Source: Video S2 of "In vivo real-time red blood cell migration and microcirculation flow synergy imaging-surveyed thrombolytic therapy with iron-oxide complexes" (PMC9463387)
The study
The authors combine label-free capillary microscopy (CM) with laser speckle imaging to follow red blood cells and blood flow in anaesthetised ICR mice, in a leg-vessel thrombosis model and during treatment with clot-dissolving drugs.

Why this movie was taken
It is the 10-minute time point of an untreated model series (after epidermis removal, then 10 min, 1, 2, 6 and 12 h after ferric chloride). An exposed leg vessel was wrapped for 3-5 min in filter paper soaked in 20% ferric chloride, which injures it; no drug was given. This is a single greyscale CM view with no dye or fluorescent marker: 420 nm light is absorbed by red blood cells, so blood appears dark, and crossed polarizers cut surface glare. The camera is described as running at 60 frames per second; playback speed is not stated. No clock, scale bar or labels appear in the frames shown, and the paper does not identify individual structures in this view.

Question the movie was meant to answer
What is the state of red blood cell movement and blood flow in the field 10 min after ferric chloride?

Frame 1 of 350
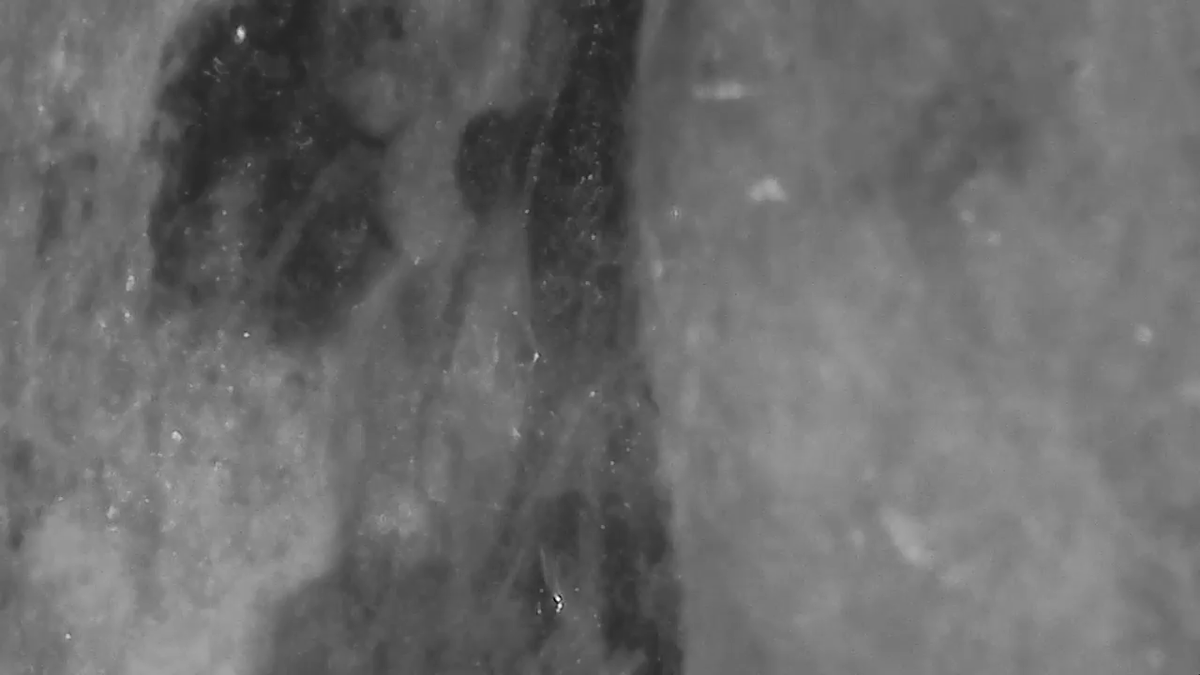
The system is a living mouse leg vessel and its surrounding tissue, ten minutes after ferric chloride injury. Haemoglobin absorbs strongly at 420 nm, so red cells supply most of the contrast: darkness reports how much blood lies in the light path, but not whether it moves. Normally the heart drives red cells through an endothelium-lined lumen whose surface resists clotting. In carotid ferric chloride models, oxidative injury strips the endothelium, haemolysed red cells may contribute, platelets and coagulation factors meet the exposed wall, and mouse vessels are reported to close in 5 to 30 minutes [PMC4116643]. This movie asks whether red cells still travel after that insult.

Blood still occupies a long, dark band, probably the main vessel, with a sharp margin on one side. The band is dense at its upper end, paler and streaked through the middle, then dark again below, where a second, fainter dark area spreads beside it. That uneven filling could mean a red-cell-poor platelet and fibrin clot or a narrowed lumen, but overlying connective tissue would look similar. Beside it, blood also lies in a rounded pocket touching the band and in a broad, irregular patch crossed by paler strands. The patch's blurred edges suggest blood that leaked or pooled, though deeper vessels are possible. One still frame cannot separate flowing from stalled blood; movement of the dark texture within the band will be the test.

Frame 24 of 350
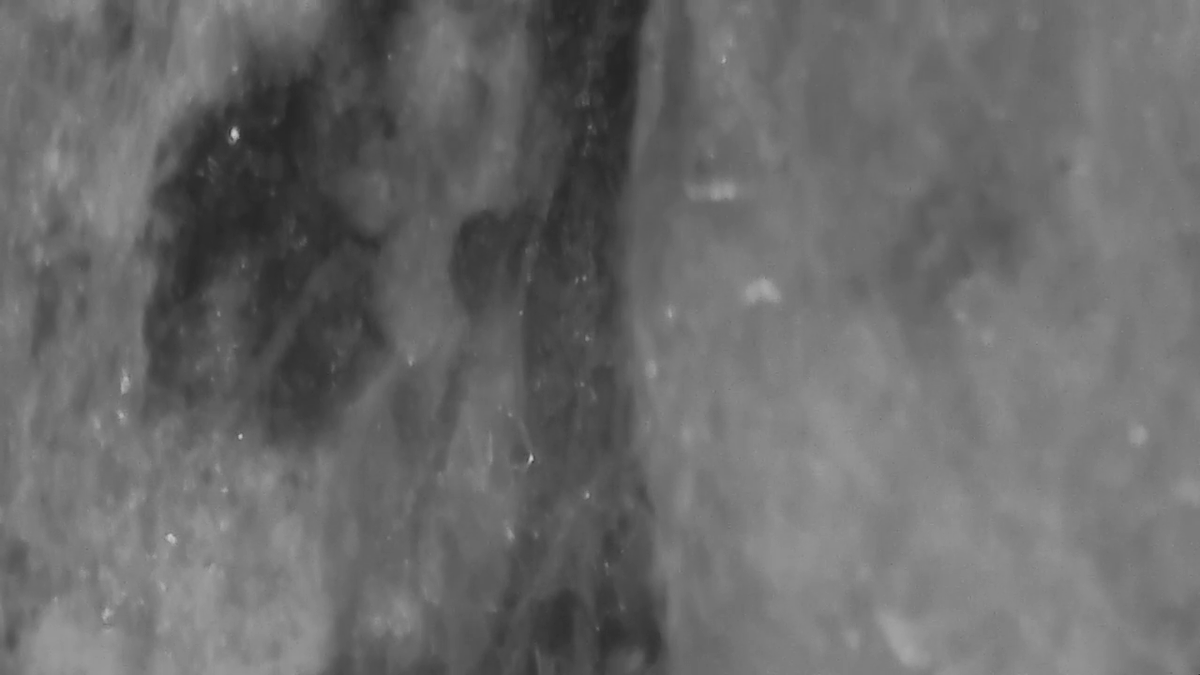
The tissue and its blood are carried along together over this interval, which shows no detectable red cell flow. The band, the rounded pocket, the broad patch and the pale tissue alike slide the same way along the vessel axis, slowly at first and then faster in uneven surges, keeping their spacing to within a few per cent. Flowing red cells would instead move relative to the vessel wall. Field repositioning or a leg shift probably explains this; a breath would bring the tissue back, which has not happened yet. Flow too fast or too fine to resolve remains possible, so stasis is not shown.

The patch keeps its outline and pale strands, so blood neither spreads nor drains visibly. Its newly exposed upper end tapers into a narrower dark strip, which makes a connected vessel somewhat more plausible than the leaked pool suggested earlier. The band looks paler beside the pocket, but fine detail softens too, so defocus is a likelier cause than red cell loss.

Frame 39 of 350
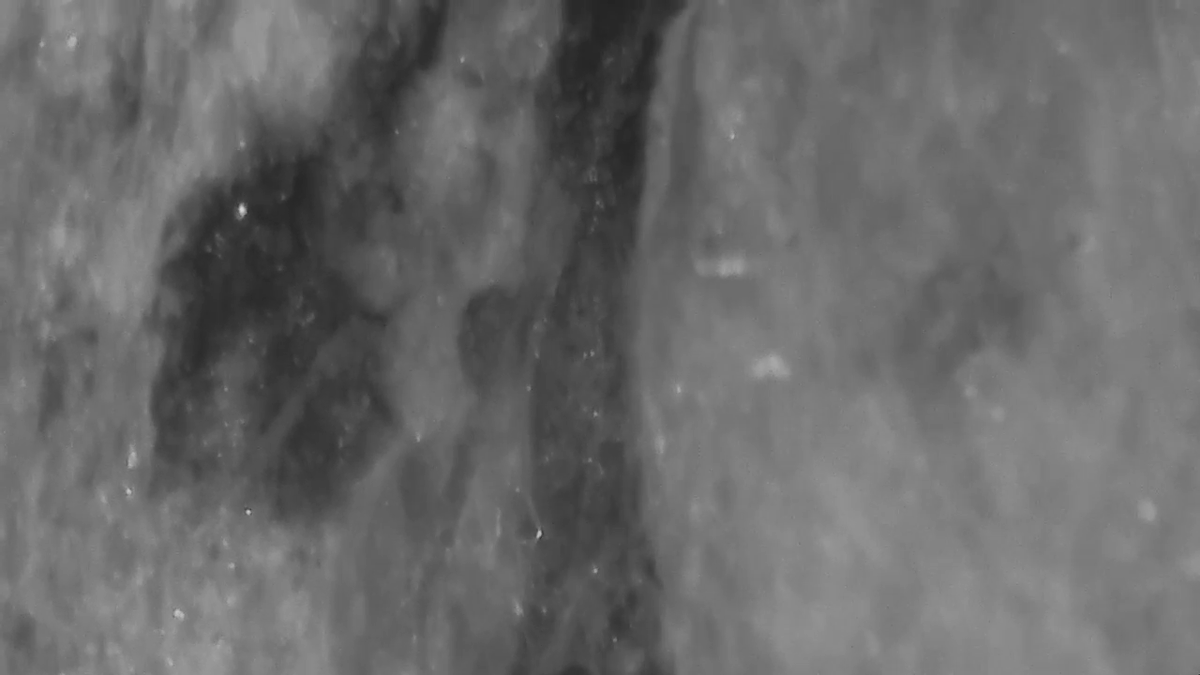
The vessel and its blood still move as one piece with the surrounding tissue, and no red cell transport can be detected. Pocket, patch and pale strands keep their spacing while sliding further the same way; the slide slows midway and then picks up again without reversing. Repositioning of the field or leg still fits better than a breath, and a pulse of blood would not carry the tissue outside the vessel with it.

The band's change from dense to paler filling travels with its wall, so it is fixed in place. That fits stalled blood, an anchored clot or overlying tissue, but blood streaming past a fixed narrowing would look the same.

More of the strip above the patch is now exposed, running beside the band as a long, narrow blood-filled path. This strengthens the idea that a vessel joins the patch, though leaked blood tracking along a tissue plane could look similar. The patch itself neither grows nor clears.

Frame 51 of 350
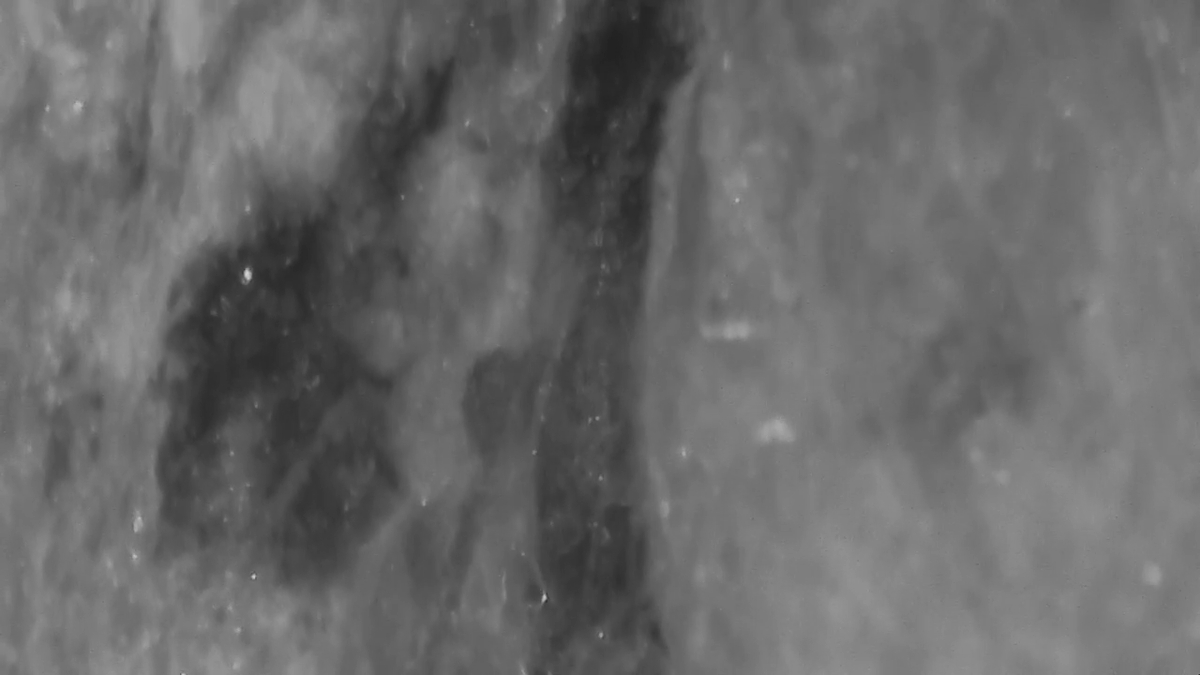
The red cells still show no detectable movement of their own. Band, pocket, patch and the pale tissue on both sides travel almost the same distance in the same direction, without reversal, in two brief surges with slower movement after each. The dark and pale stretches of the band keep their places against its wall through both surges. This adds to the case for blood held in place, but red cells streaming too fast or packed too evenly to resolve would also leave the band looking constant.

The newly exposed tissue qualifies the vessel idea. The blood-filled strip above the patch stays dark for a short distance, then fades into paler tissue instead of continuing as an equally dark path. A vessel could be diving deeper there, or holding fewer red cells beyond that point; leaked blood thinning out along a tissue plane would look similar. The patch's outline and pale strands are preserved, so no bleeding or drainage is visible over this short interval.

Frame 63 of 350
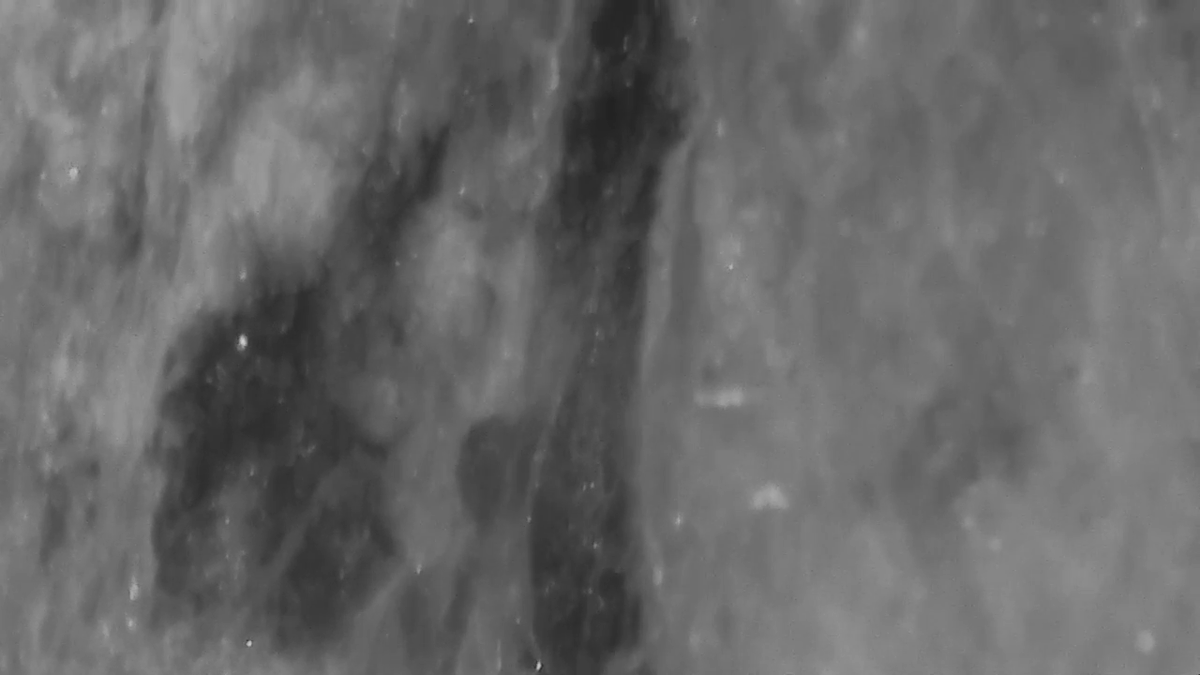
The red cells still show no movement of their own, even as the tissue slide speeds up. Travel is slower at first, with one brief surge, then nearly doubles in pace over the last third of the interval. The band's dark and pale stretches, the pocket, the patch and the bloodless tissue across the vessel all share this quickening. A heartbeat driving blood would speed the band's contents relative to its wall, so the change more likely comes from uneven repositioning of the field or leg. Blood held in place remains consistent with this, though unresolved flow is not excluded.

The newly exposed part of the band remains densely filled with blood, so the blood column continues beyond the earlier view. It looks somewhat narrower there, with paler tissue along one side. The lumen may be narrower, through anatomy or constriction, or connective tissue may cover its edge. The patch keeps its outline, with no visible bleeding or clearance.

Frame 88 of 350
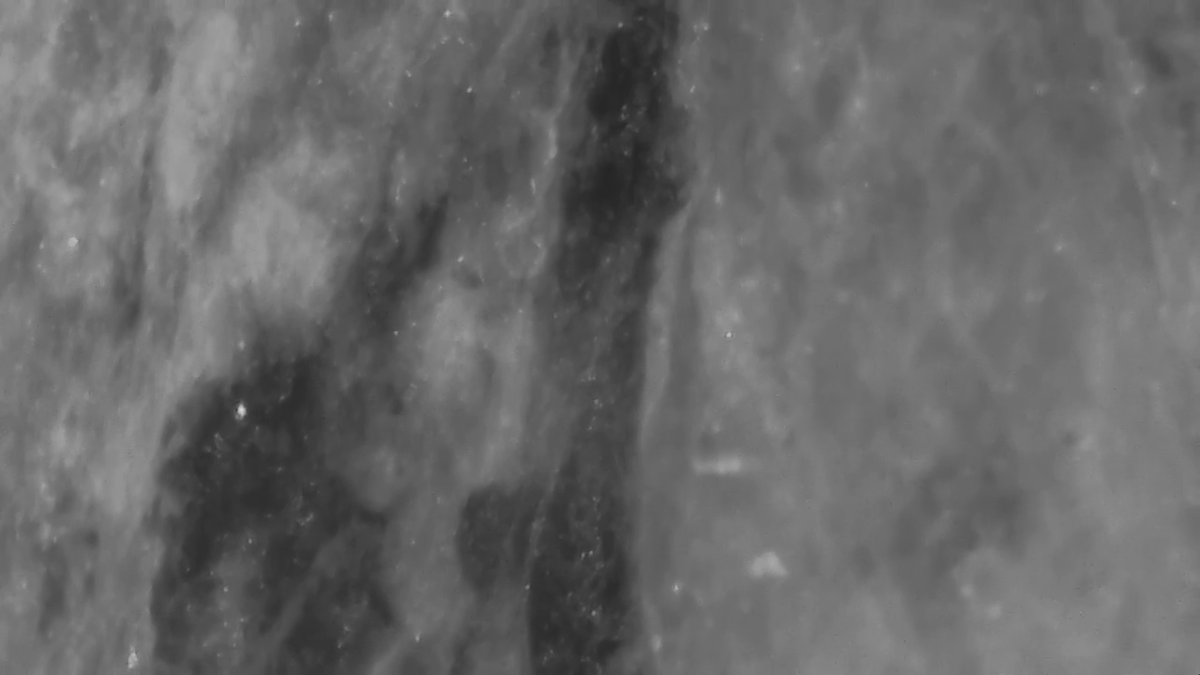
The red cells still show no transport of their own. Band, pocket, patch and bloodless tissue advance together, quickly at first, then slowly, with one brief quickening midway and no reversal. This stuttering could include a heartbeat or breathing nudging the leg, but two surges are too few to establish a rhythm, and the blood never shifts against its wall.

The tissue surface comes into sharper focus, which clarifies the pale regions. Fine, pale strands, probably collagen-rich connective tissue, run obliquely over the band's middle and along one edge of its newly exposed end. Overlying tissue therefore probably explains part of the paler filling and the apparent narrowing, weakening the case for a red-cell-poor clot or constriction there, though neither is excluded.

Even with finer detail, the band's dark filling shows no displaced clumps or gaps, consistent with stalled blood but not proof of it. The patch and its tapering strip keep their outlines, with no visible bleeding or drainage.

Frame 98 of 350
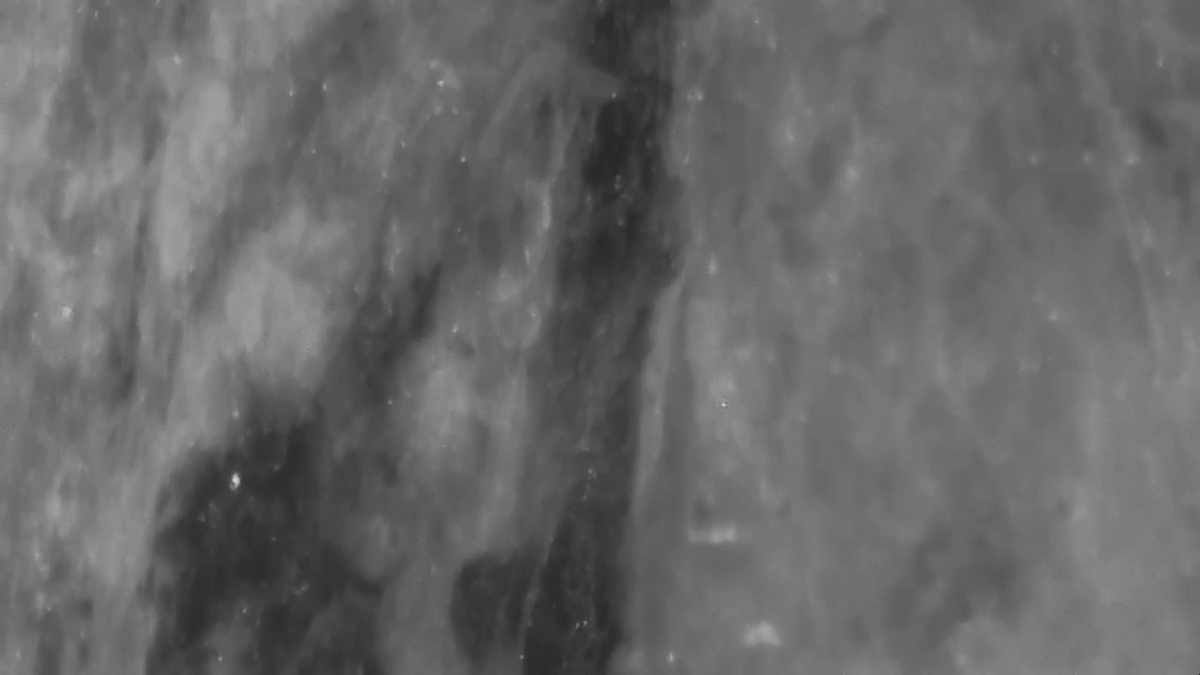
The red cells again show no transport of their own. Band, pocket, patch and the bloodless tissue across the vessel slide on together in one strong, sustained push that builds quickly, peaks midway at several times the pace of the preceding lull, and eases only at the end. Three surges in under forty frames (near 61, 77 and now 93) are about 16 frames apart, or 0.27 second at 60 frames per second. That could fit fast breathing, but nothing springs back, so uneven repositioning of the field or leg remains at least as likely.

The newly exposed stretch shows that the blood column regains its width beyond the apparent narrowing. A pale wedge reaches into the band from one side, continuous with strands arching out of the neighbouring tissue, and blood lies dark again beyond its tip. The narrowing is therefore local, and a fold of connective tissue draped over the vessel is its likeliest cause. A wall-attached, red-cell-poor clot could also indent the column, but would not readily explain strands extending outside the vessel.

Blood on both sides of the wedge does not prove that flow passes it. The patch and its strip are unchanged.

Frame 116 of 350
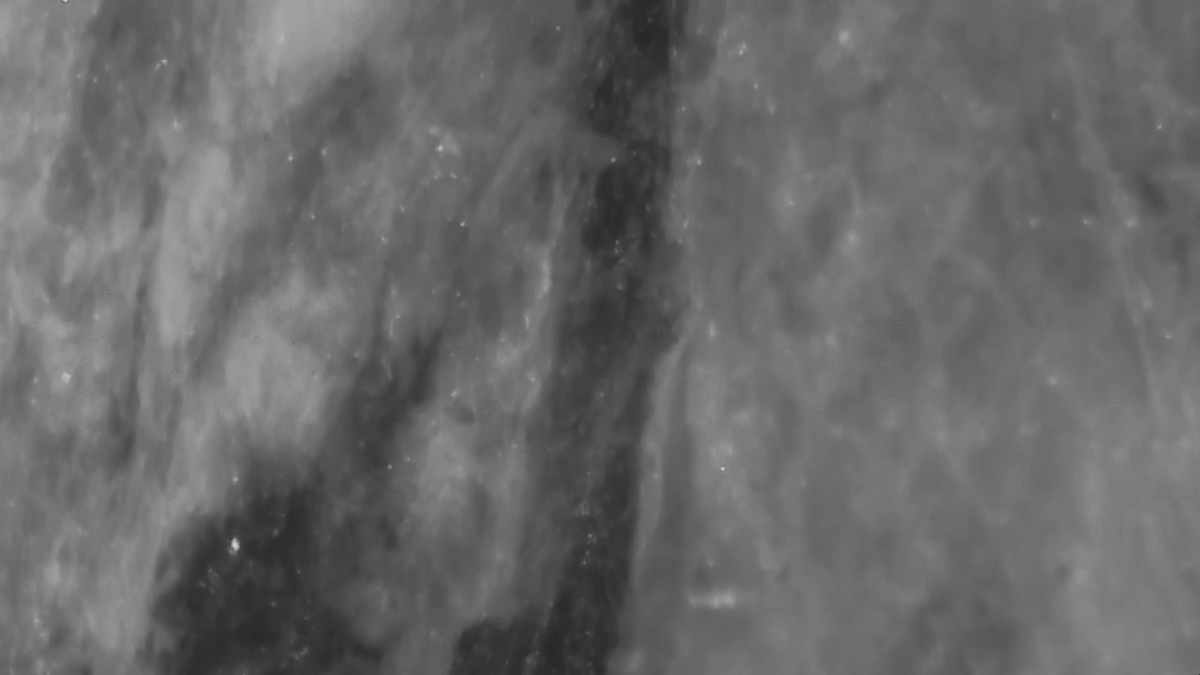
The red cells still show no transport of their own, although the tissue slide slows, surges briefly near frame 102, surges harder near 108, and then dies down. Band, pocket, patch and the bloodless tissue across the vessel share these changes without reversing. The surges are only about six frames apart, much closer than the three before them, which weakens the idea of a regular breath; nothing springs back either, so uneven repositioning still fits better.

The pale wedge and the dark blood on either side of it keep their places against the vessel wall. The wedge is therefore anchored, as a connective tissue fold or attached clot would be, rather than a cell-poor gap travelling in the stream.

Beyond the wedge, the newly exposed blood column continues dark with a crisp edge. A small, fainter dark bulge lies just outside that edge, perhaps a side branch or a little leaked blood. The vessel thus remains blood-filled along the exposed length, but filling alone does not show perfusion. The patch neither spreads nor clears.

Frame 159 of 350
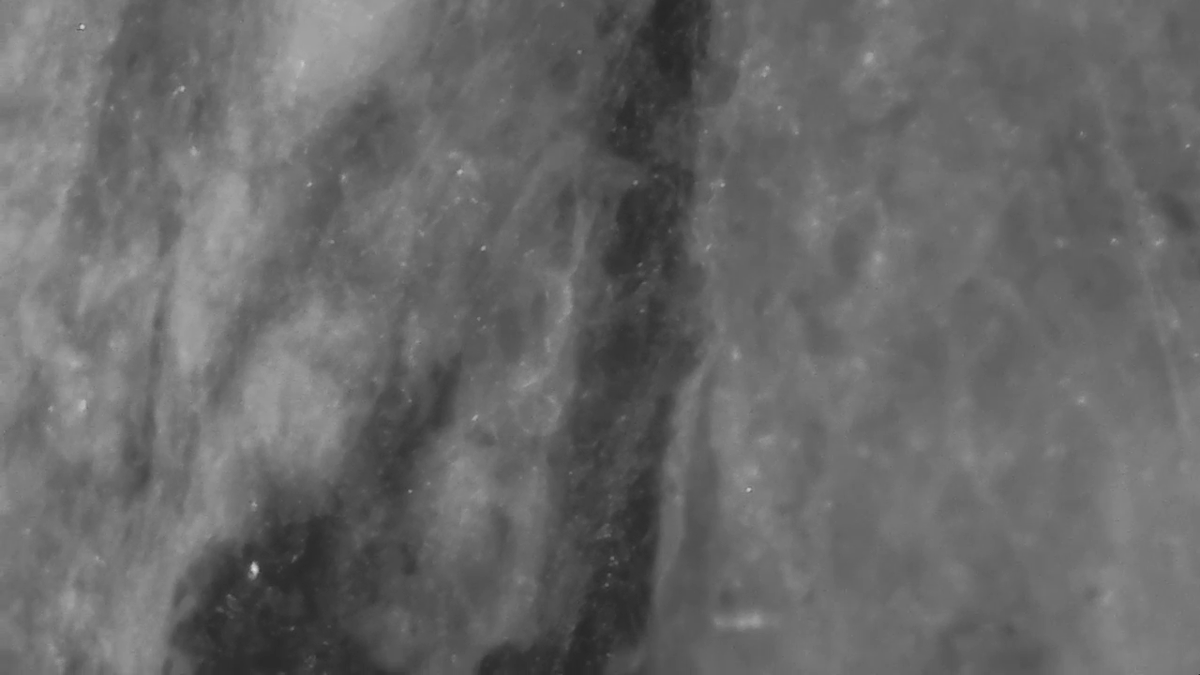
The tissue stops sliding along the vessel axis and, for the first time, starts back, while the blood still shows no movement of its own. The advance slows and pauses, then about a third of this interval's travel is undone as sideways movement quickens. The tissue across the vessel moves farther sideways and less along the axis than the patch side, so the field turns or deforms slightly.

A simple shift of the field would not do that, so movement of the leg itself, through muscle, breathing or relaxing soft tissue, now looks more likely than I judged earlier. One partial return does not establish a breathing rhythm.

The band's filling follows its wall through the reversal: the pale wedge, the blood on either side and the faint bulge beside the vessel keep their arrangement. No clump or gap travels down the lumen, which fits stalled blood, though unresolved flow remains possible. The patch neither visibly spreads nor drains, and the bulge does not visibly grow, so no active bleeding is evident.

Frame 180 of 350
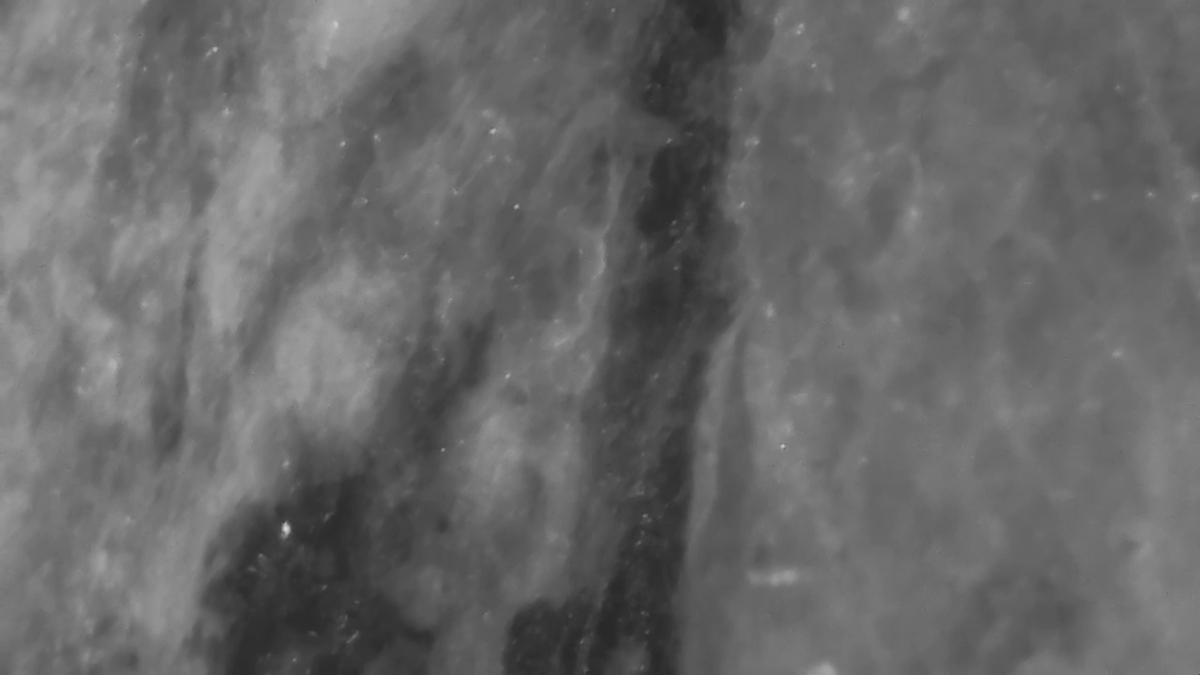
The leg tissue continues back along the vessel axis while still drifting sideways, and the red cells show no movement of their own. The return never reverses along the axis, but near frames 170 and 175 it jerks forward and then almost halts; the jerks and halts average out to the surrounding pace, so uneven frame timing could produce them as readily as the leg. Because the sideways drift is not undone, the tissue is not retracing its outward path, which argues against a simple breath-and-recoil cycle. The tissue across the vessel returns slightly farther than the patch side, so slight turning or stretching of the leg continues; a slow settling of soft tissue is my best guess.

The dark blood below the pale wedge and the mottled filling farther along the band stay fixed relative to the vessel edge. This again fits stalled blood, although flow too fast or fine to resolve would look the same.

More of the rounded pocket comes back into view beside the band, still densely filled with blood. It has therefore not visibly emptied, and the patch neither spreads nor clears.

